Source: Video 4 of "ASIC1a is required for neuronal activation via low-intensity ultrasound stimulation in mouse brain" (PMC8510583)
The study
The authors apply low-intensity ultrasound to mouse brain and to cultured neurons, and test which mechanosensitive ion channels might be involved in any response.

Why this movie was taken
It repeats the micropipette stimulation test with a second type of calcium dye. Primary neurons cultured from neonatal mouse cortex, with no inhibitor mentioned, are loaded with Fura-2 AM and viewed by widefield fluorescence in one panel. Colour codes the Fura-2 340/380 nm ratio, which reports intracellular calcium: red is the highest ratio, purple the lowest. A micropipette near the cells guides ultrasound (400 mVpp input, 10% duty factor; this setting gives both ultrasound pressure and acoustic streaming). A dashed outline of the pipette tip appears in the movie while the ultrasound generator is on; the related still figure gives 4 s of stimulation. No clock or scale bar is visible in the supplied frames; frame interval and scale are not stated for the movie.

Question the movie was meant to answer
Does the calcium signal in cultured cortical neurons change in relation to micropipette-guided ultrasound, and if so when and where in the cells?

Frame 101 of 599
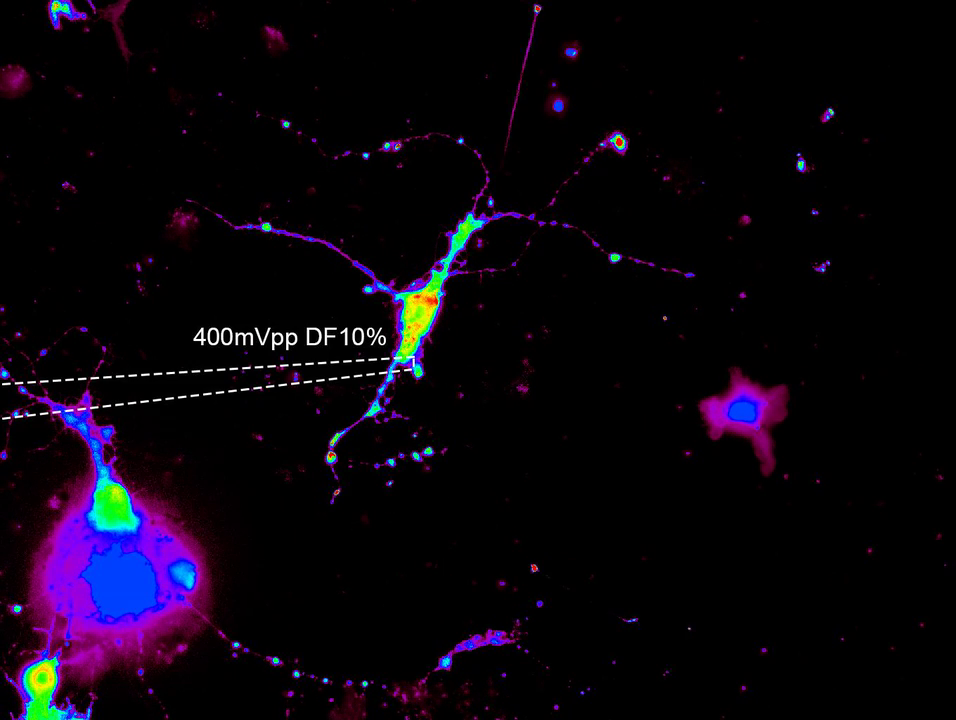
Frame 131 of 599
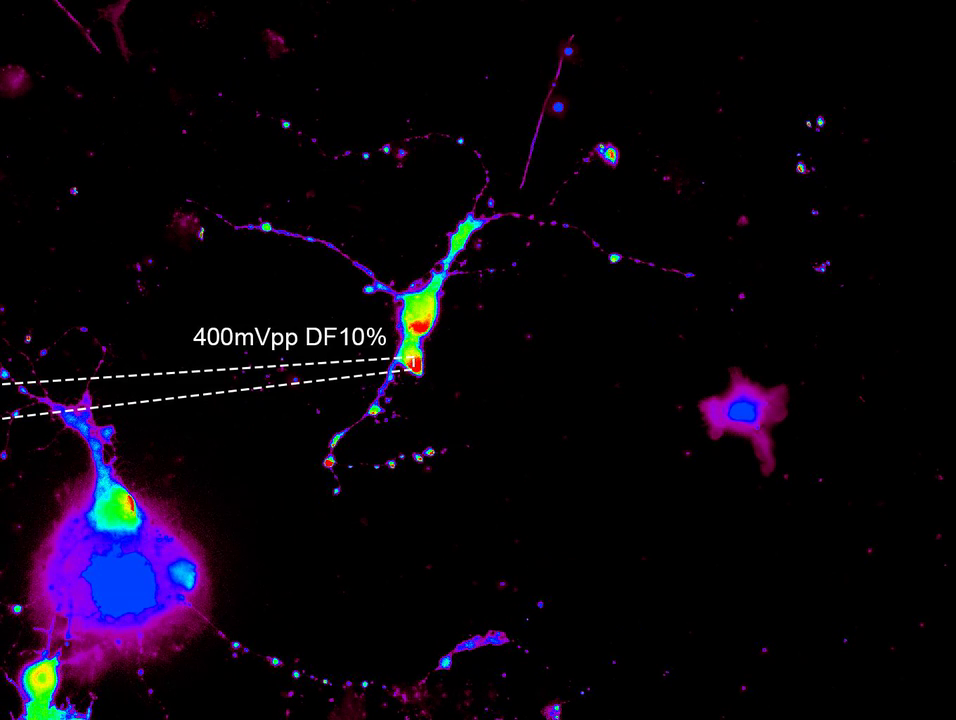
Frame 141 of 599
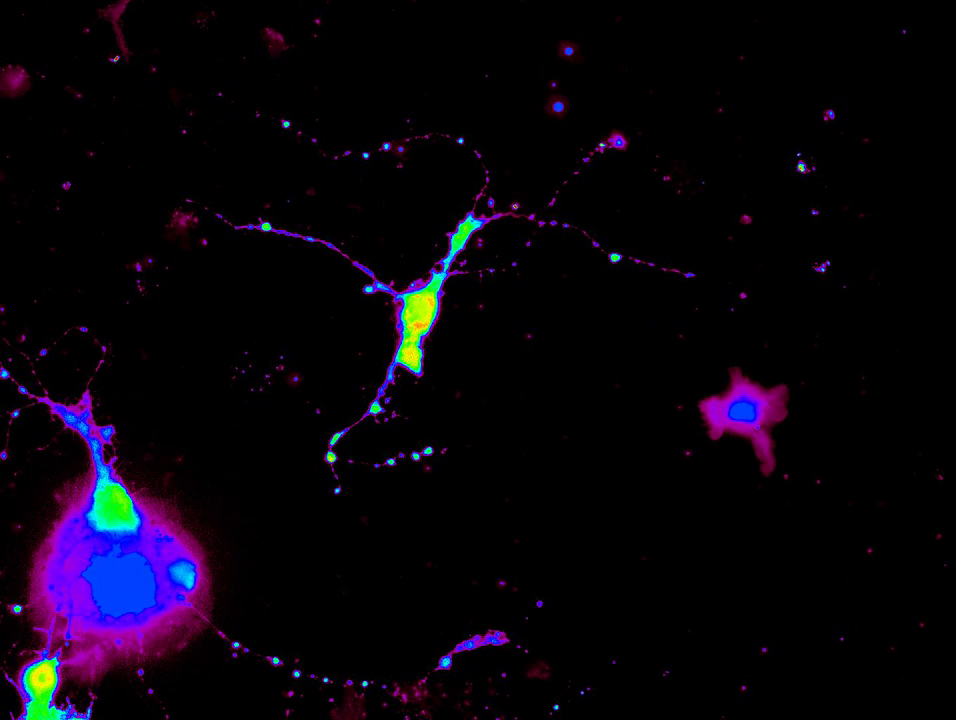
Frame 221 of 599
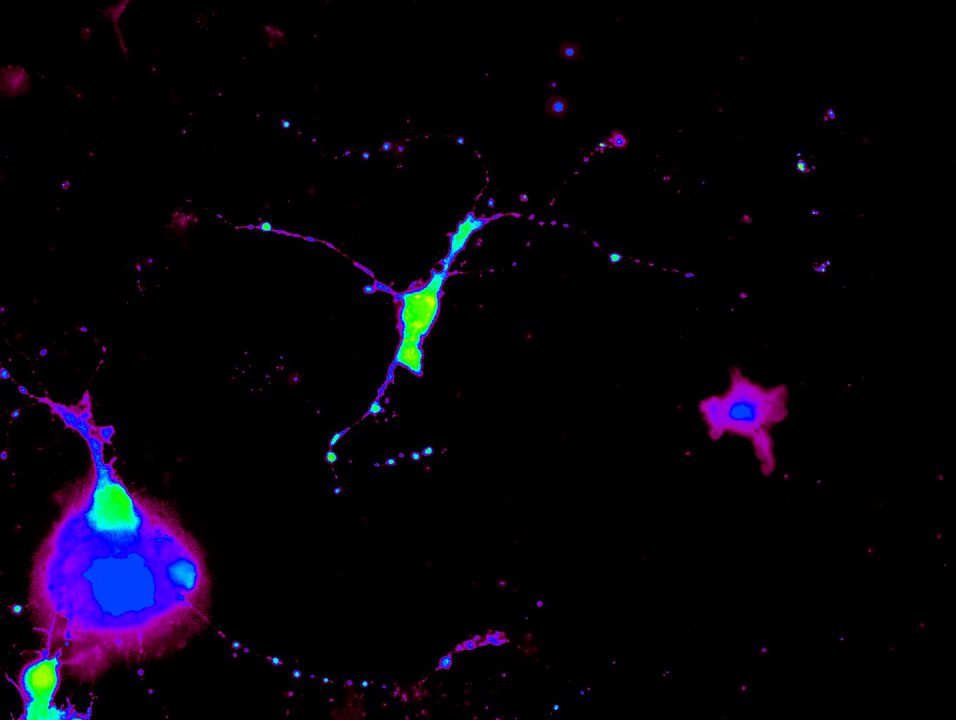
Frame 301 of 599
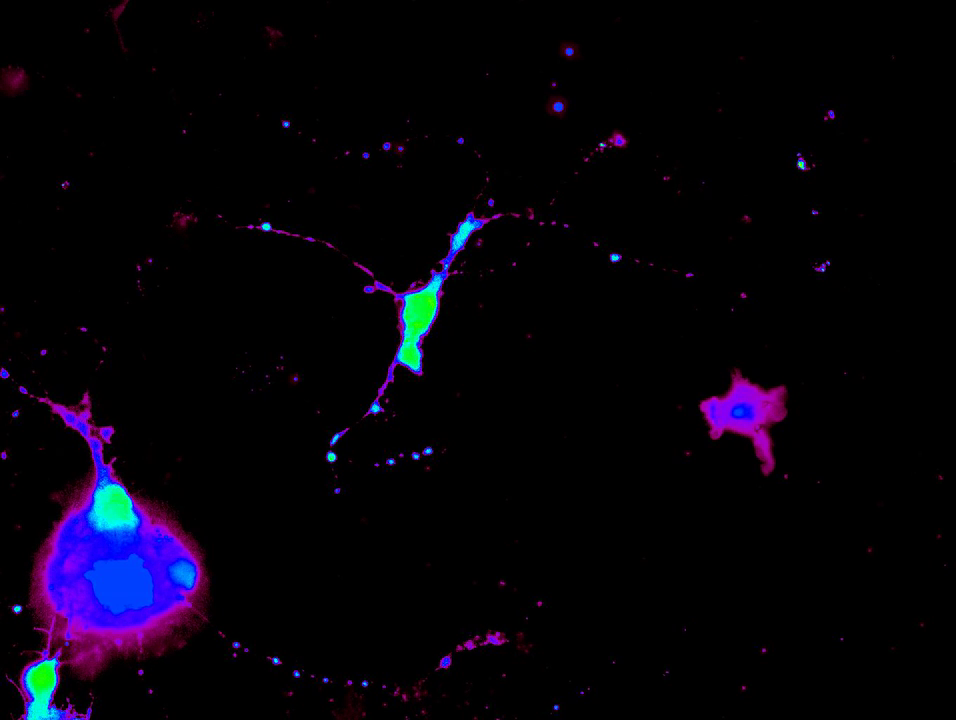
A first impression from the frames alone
The neuron base nearest the pipette is remodelled during ultrasound and does not recover. Seen: the tapering base and separate side lobe merge into one broad bulb early in stimulation. The bulb keeps that form to the end, although other displaced parts move back when the outline disappears. Inference: streaming may have folded or pushed the lobe onto the soma (passive, then adhered), the cortex may have yielded, or local calcium may have loosened the cytoskeleton. A lasting shape change in the one clear responder means the calcium signal could accompany membrane strain or injury rather than gentle channel gating. It also makes the base's later ratio hard to compare with its earlier ratio.

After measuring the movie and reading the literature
One neuron's base stays reshaped after ultrasound flow
In the one neuron that could be examined closely, the end nearest the ultrasound pipette filled in from two prongs to one blunt bulb within about two seconds of switch-on and kept that shape for the rest of the movie, while beads beside it were pushed aside and mostly sprang back; the cause was not tested.

First, what could not be tested: there is no flow-only, calcium-free, dye-entry or focus-stack control for this cell, and the raw 340 and 380 images are not available. The change below is seen in 1 of 1 neuron; its cause is inference.

Before stimulation the central neuron ends in a tapering base and a small side lobe joined by a thin web. The movie has about 60 distinct images, roughly 1 s apart. In the first stimulated image the two prongs are still separate; in the second they form one blunt bulb with a waist above it. The gap, relative to the soma, fell from 0.62 to 0.53 before stimulation and was 0.87 afterwards, the largest lasting change in the field. Base area at half the soma level rose from 292 to 393 pixels, but it had been 405 at the start, when the ratio was higher, and at a lower contour it did not change. So a thin envelope filled and rounded; it did not grow. Beads below the cell moved 2-5 pixels and mostly returned, one keeping an offset of 0.9 pixel. Small lasting changes also occur elsewhere. The soma and other cells did not shift.

Fluid streaming is the likeliest force. Particles streak during stimulation, and beads move away from the tip axis as the paper's flow sketch would predict. The other movies give mixed support: lasting displacement in Video 2 and in one of two panels of Video 5, recovery in Video 3, none in the pressure-mode Video 1. None shows the same merging, and Video 1 is not a clean no-flow control because the sketch is said to come from it. Active contraction and local folding remain possible. Contraction is less likely because merging precedes the large red patches, but some red pixels in the soma come earlier.

The paper prints the change without describing it in the passages found. Figure 2-figure supplement 2 shows the merging between t10 and t11, and the second round begins with the same bulb. That round is the authors' argument against bilayer damage. It was made on an already reshaped cell and cannot exclude a leak that reseals. Nor does the movie show injury: dye is kept and the signal declines smoothly. On another platform streaming deforms cells that recover within about 20 s. What remains new is a lack of recovery in one neuron, mainly a caution when comparing the base's ratio before and after stimulation.

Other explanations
1. Active, calcium-driven contraction or cytoskeletal loosening (0.15). For: ratio rises in the same cell; 81 red pixels, mainly in the upper soma, already in image 105. Against: merging is complete in image 115 (11 red pixels), before the large patches at the base and soma (213 and 285 px in 125-135). Untested.
2. Local folding or projection overlap in depth (0.13). For: single-plane widefield; envelope area at 30% unchanged; soma edge slightly wider after. Against: whole-field registration unchanged; form lasts 46 s and is present in the second round. Whole-field refocus is unlikely; local folding is not excluded.
3. Lasting local ratio rise in an unchanged web (0.05). For: 30% area unchanged. Against: left bulge grows, lobe tip shortens, waist narrows.
4. Membrane tear or injury: possible companion. Against gross lysis: dye is kept, ratio declines smoothly, some sites respond in a second round. A brief resealing leak is untestable here.
5. Colour scaling, compression, splicing (0.02): the crotch jumps against a steady decline and other cells do not.

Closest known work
PMC8510583 (source; opened by passages and figures): same neuron, change printed but not described in passages found.
PMC7856903 (opened by passages), nearest result: gigahertz acoustic streaming deforms cells; quick recovery within 5 s, original shape by about 20 s. Same: streaming deforms a cell. Differs: device and cells; here no recovery over about 46 s. What is left as new: only that one neuron near a guided-ultrasound tip did not recover.
Abstracts only, not opened: PMC10673841 (single-neuron deformation evokes calcium plateaus), PMC8789820 (ultrasound excites cortical neurons mechanically), PMC9139135 (review, cytoskeleton fluidisation), PMC5864927 (shear and calcium in astrocytes).

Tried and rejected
- Loss of the dim nuclear disc as a stimulation effect: nucleus minus ring already went from -0.26 to -0.10 before stimulation.
- Drift and whole-field defocus: not supported, although soma edge width rose slightly.
- Hand-placed regions for large cell and star in a check missed their targets; dropped. Left and right bead regions in a check returned nothing.
- Video 3 stimulation block counts are inflated by arrowheads.
- Red patches: 285 px at frame 135, 0 at 145, the same step in which beads spring back. Moving structures between 340 and 380 exposures could add false ratio; noted, not proved.
- Claim that everything except the base recovers: rejected, other small lasting changes exist.

